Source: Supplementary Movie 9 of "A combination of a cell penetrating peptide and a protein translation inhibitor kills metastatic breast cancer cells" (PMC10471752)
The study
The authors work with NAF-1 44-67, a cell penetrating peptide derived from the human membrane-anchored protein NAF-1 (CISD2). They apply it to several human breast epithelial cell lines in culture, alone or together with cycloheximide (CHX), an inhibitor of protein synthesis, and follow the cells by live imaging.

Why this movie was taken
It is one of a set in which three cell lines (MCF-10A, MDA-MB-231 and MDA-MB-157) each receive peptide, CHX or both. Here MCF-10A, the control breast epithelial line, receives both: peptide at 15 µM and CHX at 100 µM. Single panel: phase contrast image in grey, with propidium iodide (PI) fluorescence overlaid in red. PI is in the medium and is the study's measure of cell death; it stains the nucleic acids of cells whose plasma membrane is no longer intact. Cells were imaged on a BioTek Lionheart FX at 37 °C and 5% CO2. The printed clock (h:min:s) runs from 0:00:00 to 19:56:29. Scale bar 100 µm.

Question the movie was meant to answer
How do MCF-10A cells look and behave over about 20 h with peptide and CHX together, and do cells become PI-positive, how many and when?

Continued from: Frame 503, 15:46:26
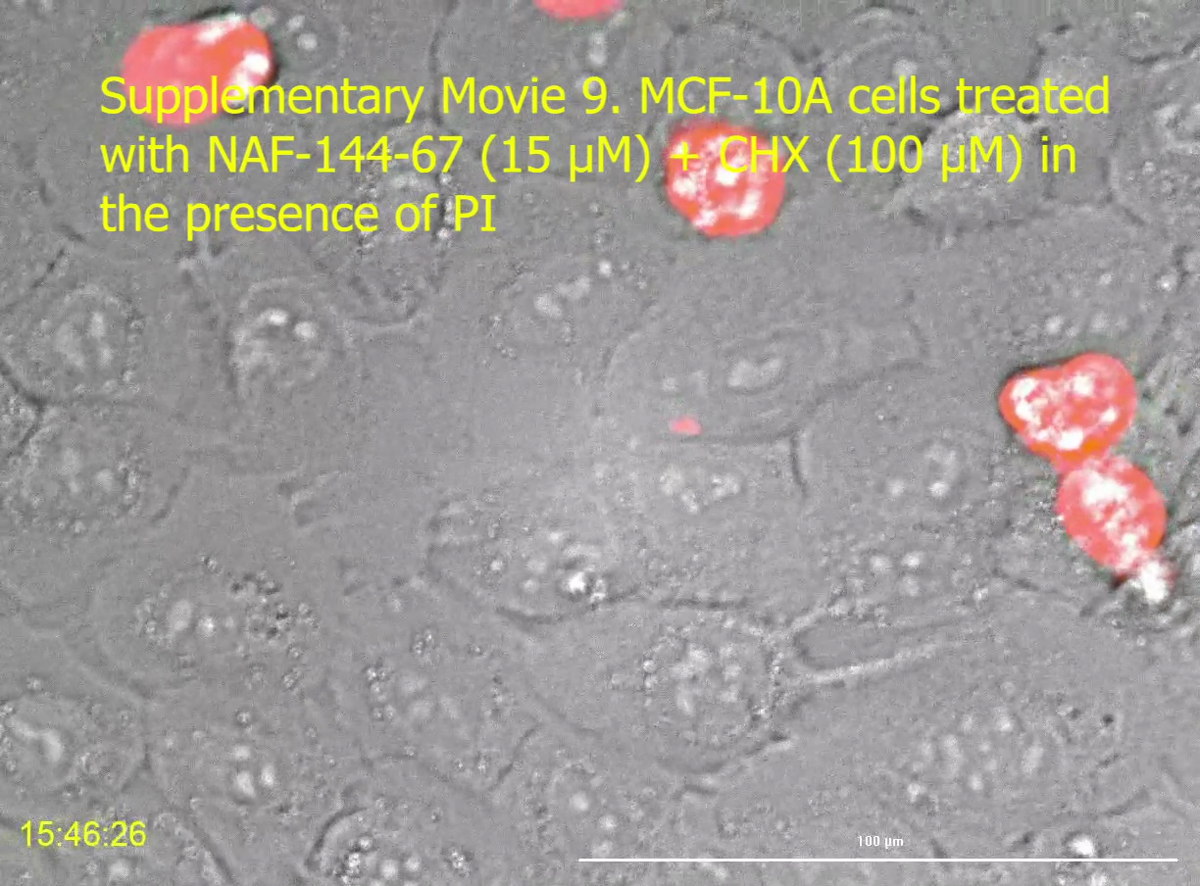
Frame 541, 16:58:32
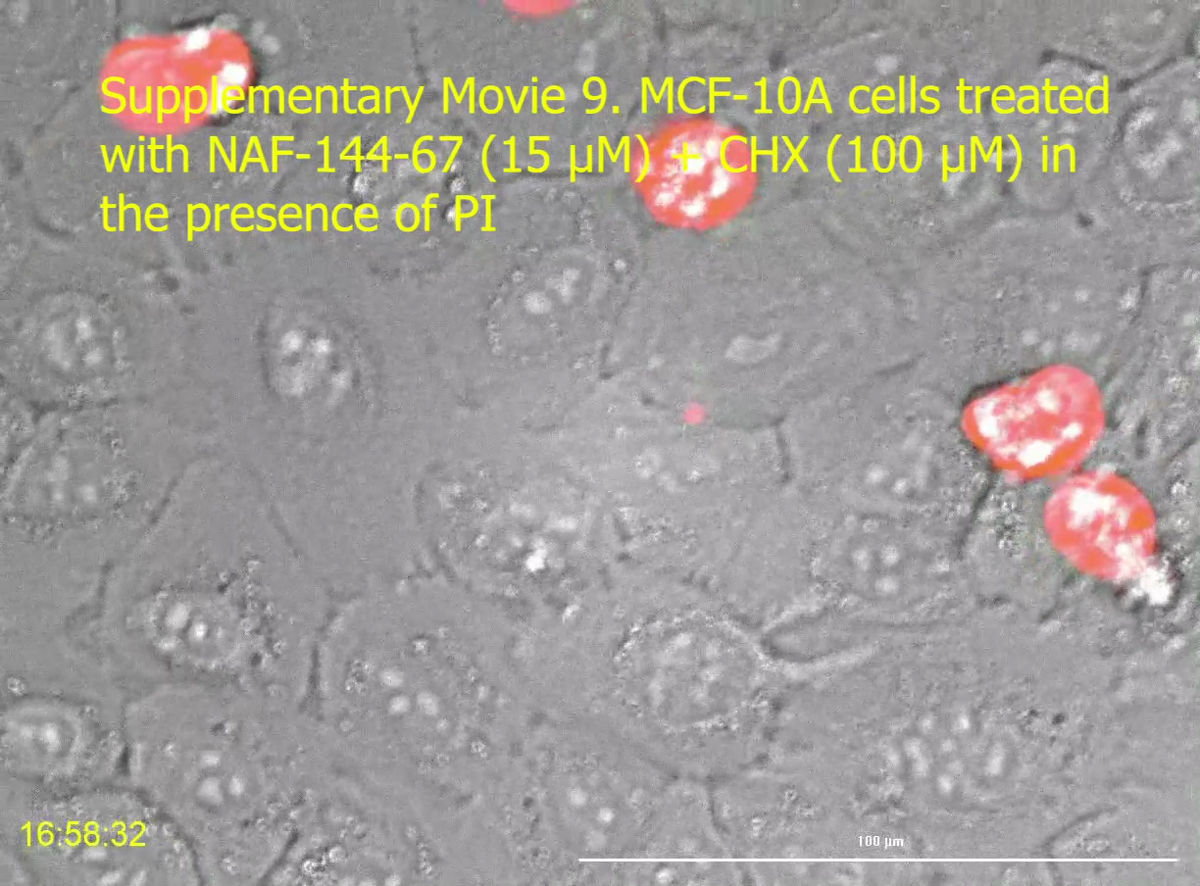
The two lobes of the contracted cell beside the upper dead cell have flattened into two neighbouring thin cells or cell halves, and neither took up PI. The bright, steep body had faded by 16:20. From about 16:27 a dark seam runs between the parts and ends in a clear three-way corner; the larger part keeps bright nucleoli, and by about 16:50 small round nucleoli also show in the other. One outline has thus become two compartments, probably both nucleated. That fits a division, a binucleate cell splitting or two overlapping cells separating, and rules out early death as the best reading. Respreading took about half an hour, presumably with existing adhesion protein.

Among the left cells, the one that passed through the wedge stage moved its nucleus about 5 µm rightward, against the leftward motion of most of the sheet, and drew its perinuclear region into a compact, smooth oval. Nucleoli remain distinct and PI stays out. The right-hand dead pair pivots: its upper member slides about 6 µm left and the lower only about 2 µm, with no more than a brief narrow gap between them, probably because different neighbours carry them. The lower cell's stalk shortens by roughly 10 µm, so it is still dynamic.

No living cell becomes PI-positive in 72 minutes.

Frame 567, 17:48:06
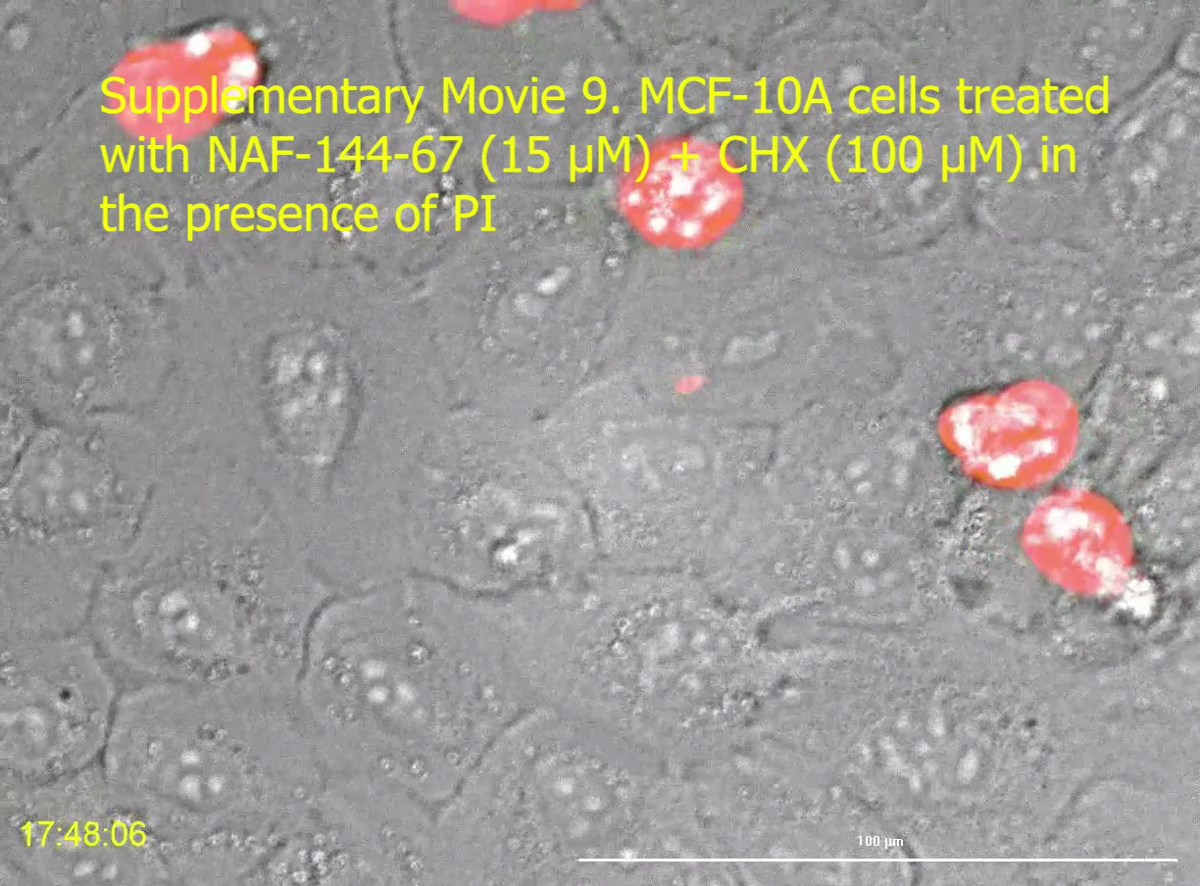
The MCF-10A sheet remains alive and motile almost 18 h into peptide plus CHX, and no living cell in view becomes PI-positive. The two parts of the cell that contracted and pinched beside the upper dead cell stay thin and PI-negative. The seam between them persists and nucleoli show on both sides, so the pinch produced, or exposed, two living nucleated neighbours. The right-hand dead pair now moves together, about 4-5 µm left and down, while the upper left dead cell slides about 2 µm right, so neighbours probably carry them and stage drift cannot explain it all.

Among the left cells, the compact oval has stretched into a teardrop, and its nucleoli have spread along its long axis. The nucleus is probably being drawn out by actomyosin or by a narrowing cell; its nucleoli remain distinct.

The PI speck moves about 5 µm toward the upper nucleus, mostly between 17:05 and 17:14, while that nucleus barely shifts. Transport within the upper cell or over its surface now fits better than passive carriage with the nucleus. The lower cell's stalk fades late, perhaps by flattening, though focus contributes.

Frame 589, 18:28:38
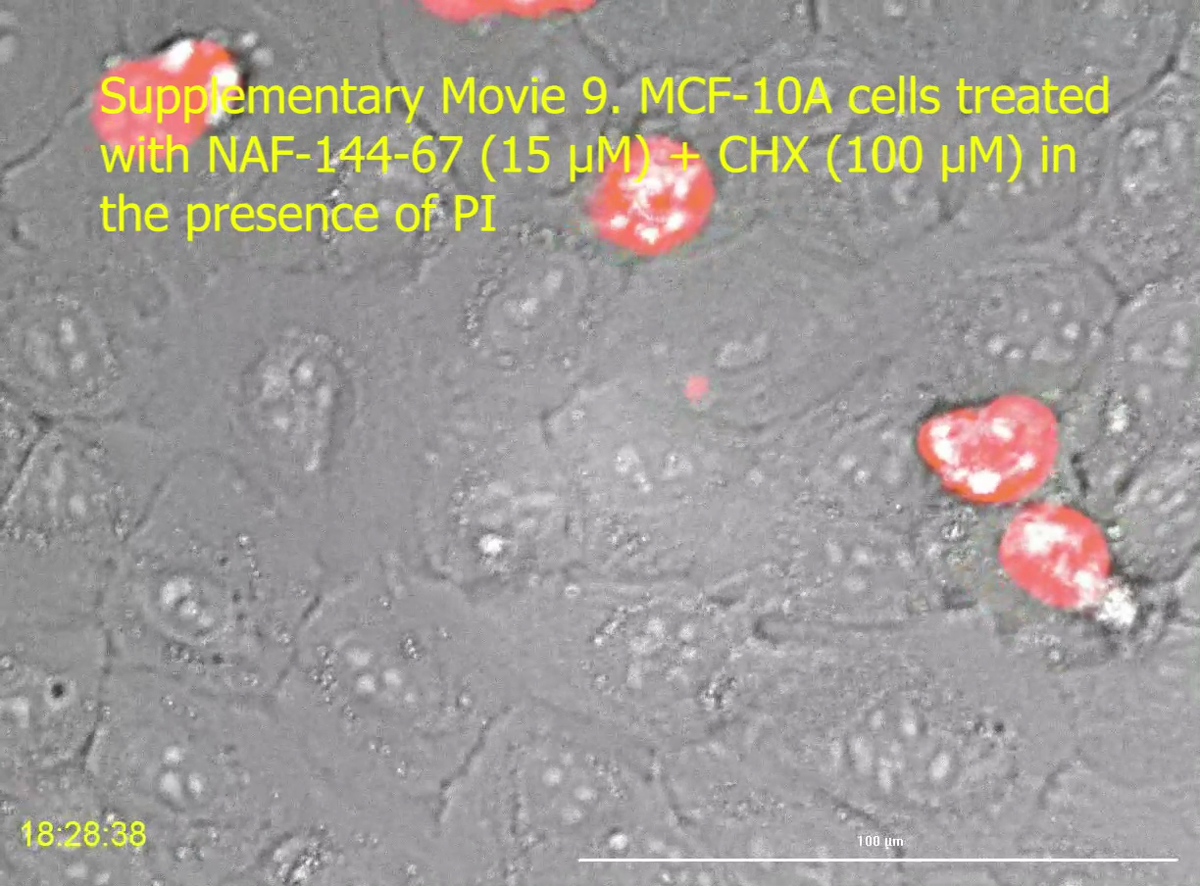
The MCF-10A sheet keeps remodelling its margins at 18.5 h, and no living cell in view becomes PI-positive. All the fully visible dead cells move about 4-5 µm leftward along with several living nuclei, so much of this displacement could be shared drift or collective flow.

Against it, the PI speck wobbles but stays almost in place. The upper nucleus therefore comes slightly closer while the lower one moves away. This fits the upper cell as host, but material stuck to the dish beneath would also stay put, so my transport reading is less secure.

Among the left cells, the teardrop keeps its taper until about 18:12, then broadens by roughly 3 µm, with nucleoli still distinct. The earlier stretching was probably reversible deformation as tension eased. Near the lower cell's stalk, a margin sharpens into a long, straight seam from about 18:12; neighbours may be aligning their edges under tension, though focus affects its visibility.

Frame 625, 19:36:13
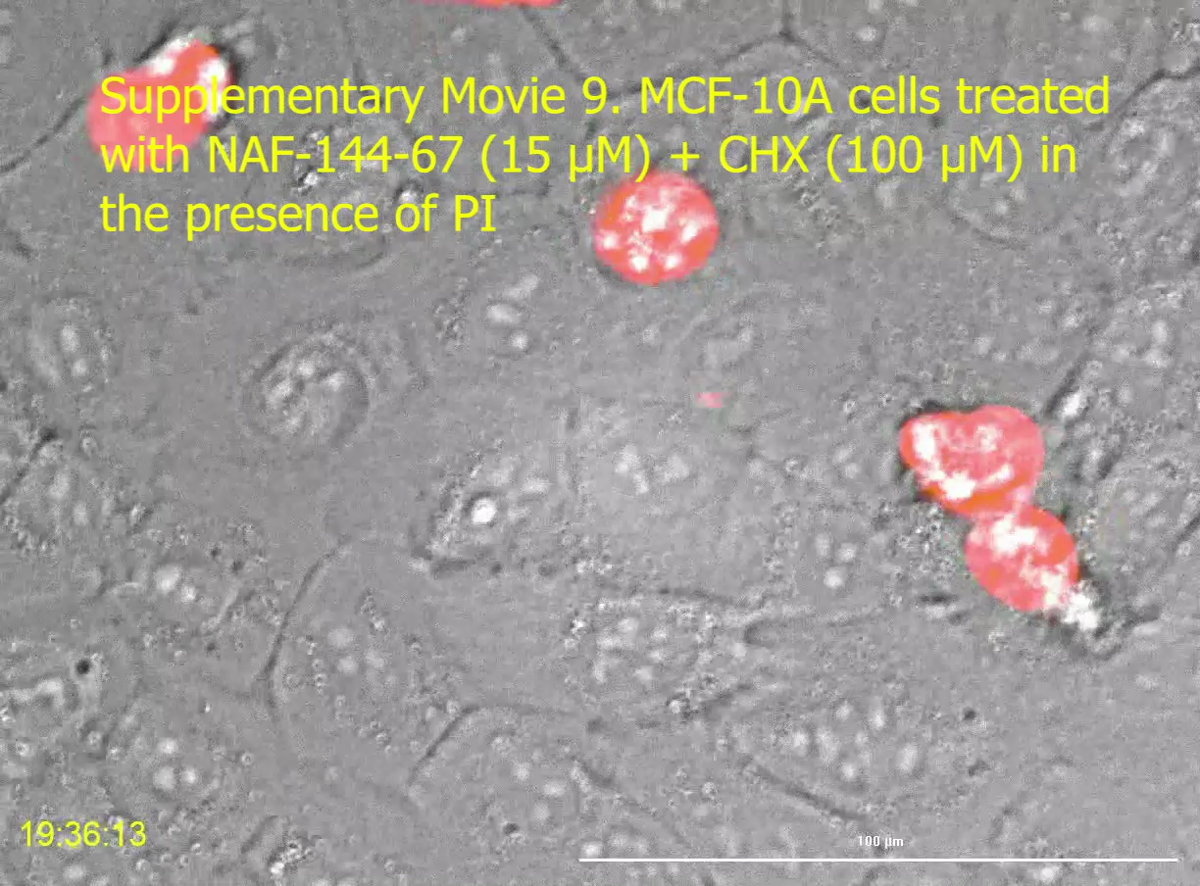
The MCF-10A sheet is still alive and reshaping at 19.6 h, and no living cell in view becomes PI-positive. Among the left cells, the teardrop rounds up by about 19:02 and stays a broad oval with distinct nucleoli, which strengthens the reading of reversible deformation over early death.

A neighbour to its lower right does the reverse. From about 19:02 its perinuclear region draws into a wedge with a dark, pointed margin, probably through actomyosin retraction or folding. This is the cell that took up the small dead-cell body in the first hours: the bright inclusion inside it is the same one, still refractile and PI-negative some 16 h after it lost its stain, so any digestion has left a residue. It shifts about 5 µm toward the cell's upper side. The cell keeps its nucleoli and excludes PI.

The dead cells move in different directions. The upper one descends about 5 µm, while the right-hand pair slides 2-5 µm and closes up, so local cell movement probably carries them, and drift alone cannot explain it.

The PI speck dims and moves about 3 µm rightward and down, much as the lower nucleus shifts right while the upper one moves left. That weakens the upper-cell and dish-bound readings, so its host remains unresolved.

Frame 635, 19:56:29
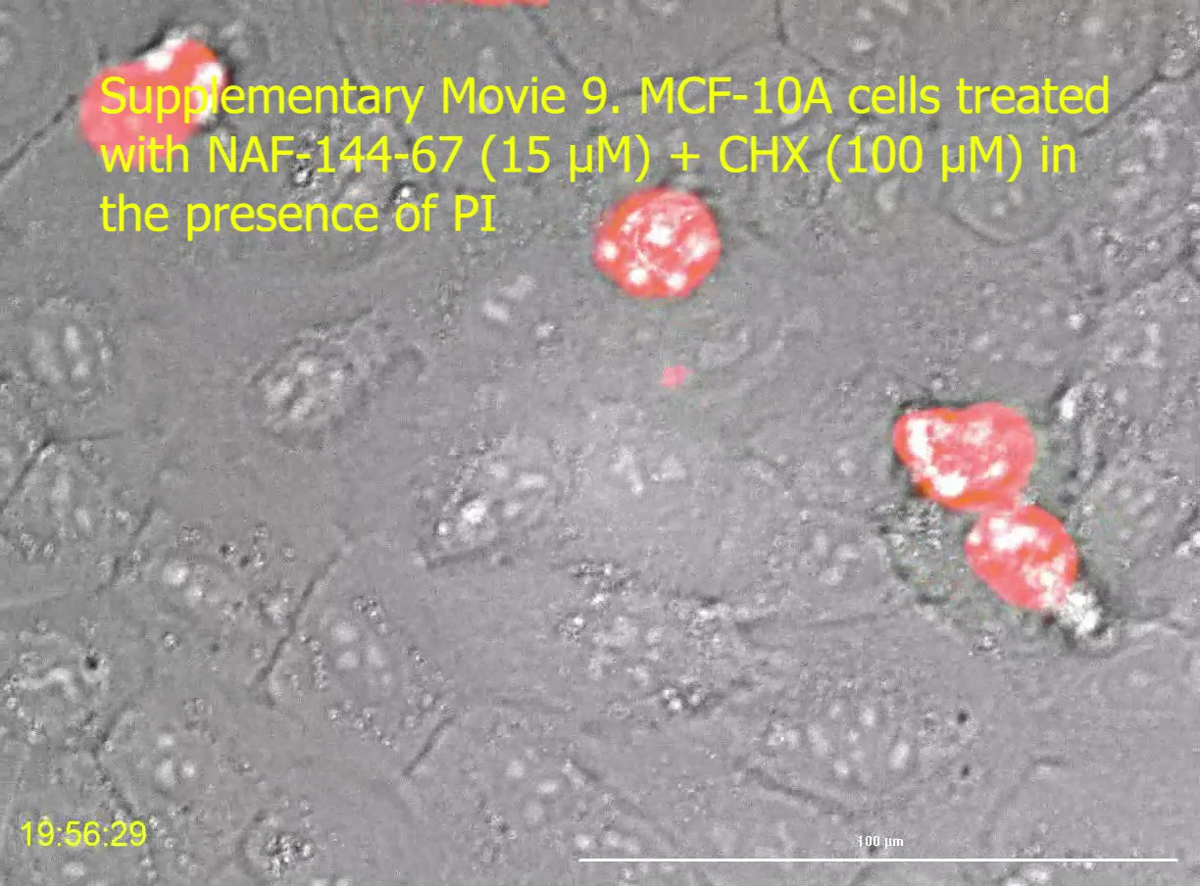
The MCF-10A sheet ends the movie alive and still remodelling after almost 20 h of peptide plus CHX, with no living cell newly PI-positive. Among the left cells, the broad oval narrows again into a slanting ellipse by 19:54 with its nucleoli distinct, so this cell keeps deforming reversibly.

Beside the right-hand dead pair, a granule-rich cell region gains a thick, dark margin by 19:54. It is probably contracting or folding around the dead cells; early rounding is possible, but PI stays out and the movie stops too soon to tell.

The PI speck jumps about 7 µm up and left between 19:45 and 19:54, skirting the upper nucleus, while both adjacent nuclei barely move. This again favours transport in or on the upper cell and argues against dish-bound debris.

Only two cells were seen becoming PI-positive, both within about 3 h; other dead bodies were already stained when first seen. This combination therefore causes no wave of death here, although this movie alone cannot show what killed those two.

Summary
MCF-10A cells form an adherent epithelial sheet that moves by remodelling actin, adhesions and junctions. CHX should prevent replacement of short-lived proteins, while the NAF-1 peptide tests whether these control cells tolerate it without that synthesis. A division already under way at 0:00 finished, and both daughters had respread by 0:51, so existing proteins probably sufficed. Two cells then died: one blebbed by 0:36 and took up PI by 1:07, the other blebbed at about 2:10 and took up PI from 2:38. Both became swollen and PI-filled. This order suggests apoptosis followed by secondary necrosis, but does not identify the pathway. From about 5 h the remaining cells stayed spread, kept distinct nucleoli, excluded PI, and rearranged into a more closely fitted sheet (8–13 h). One cell contracted from about 15:10, pinched into two lobes at 15:32–15:35 and flattened as two PI-negative neighbours. More PI-positive bodies entered view later, already stained. At 19:56 the sheet was still alive and moving.

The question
The movie answers this clearly for the cells in view, but only partly for the treatment. Most cells remain attached, motile and PI-negative for 20 h (compare 0:00, 5:28, 11:31, 15:46 and 19:56). One cell was PI-positive at the start, and two were seen converting, both within 3 h. The right-hand pair and the top-edge body were already stained on arrival, so their death times are unknown, and a few deaths outside the field could have been missed. The movie shows no late wave of death. It cannot attribute the two deaths to peptide or CHX: in the companion movie of untreated MCF-10A, one cell in view also turns PI-positive, at about 6.5 h, and the peptide-only and CHX-only fields contain a few PI-positive bodies too. Neither peptide uptake nor translation block is measured; other work describes this peptide as permeating and killing malignant cells but not normal ones (PMC9604715). Counts over more fields are needed.

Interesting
1. One outline became two PI-negative compartments, each with nucleoli, after the contraction and pinch near 15:32. It may be a division more than 15 h into CHX, which would be surprising because cyclins must be made anew; a binucleate cell splitting or two overlapping cells separating would look similar. The pinch is fairly certain, its meaning is not. Apart from the first, no other division was noted. Test: a nuclear label and cell-cycle reporter with a puromycin-incorporation check of translation, and a myosin inhibitor.

2. Whole PI-filled corpses persisted for many hours, and a tiny PI speck kept its stain from 0:00 to the end. By contrast, a small refractile body that became PI-positive at 0:18 seemed to be engulfed, lost its signal by 3:22, and stayed visible as an unstained inclusion to the end. Neighbours may clear fragments but not swollen corpses. Persistence is fairly certain; engulfment is probable; digestion is a guess, as PI could also fade. Test: membrane and lysosome labels with confocal imaging, with and without phagocytosis or lysosome inhibitors.

3. Both dying cells blebbed about half an hour before PI entered, so PI alone dates these deaths late. The timing is fairly certain, but only two cells were seen. Test: add a caspase reporter and a caspase inhibitor, and compare with the background deaths in untreated cells.

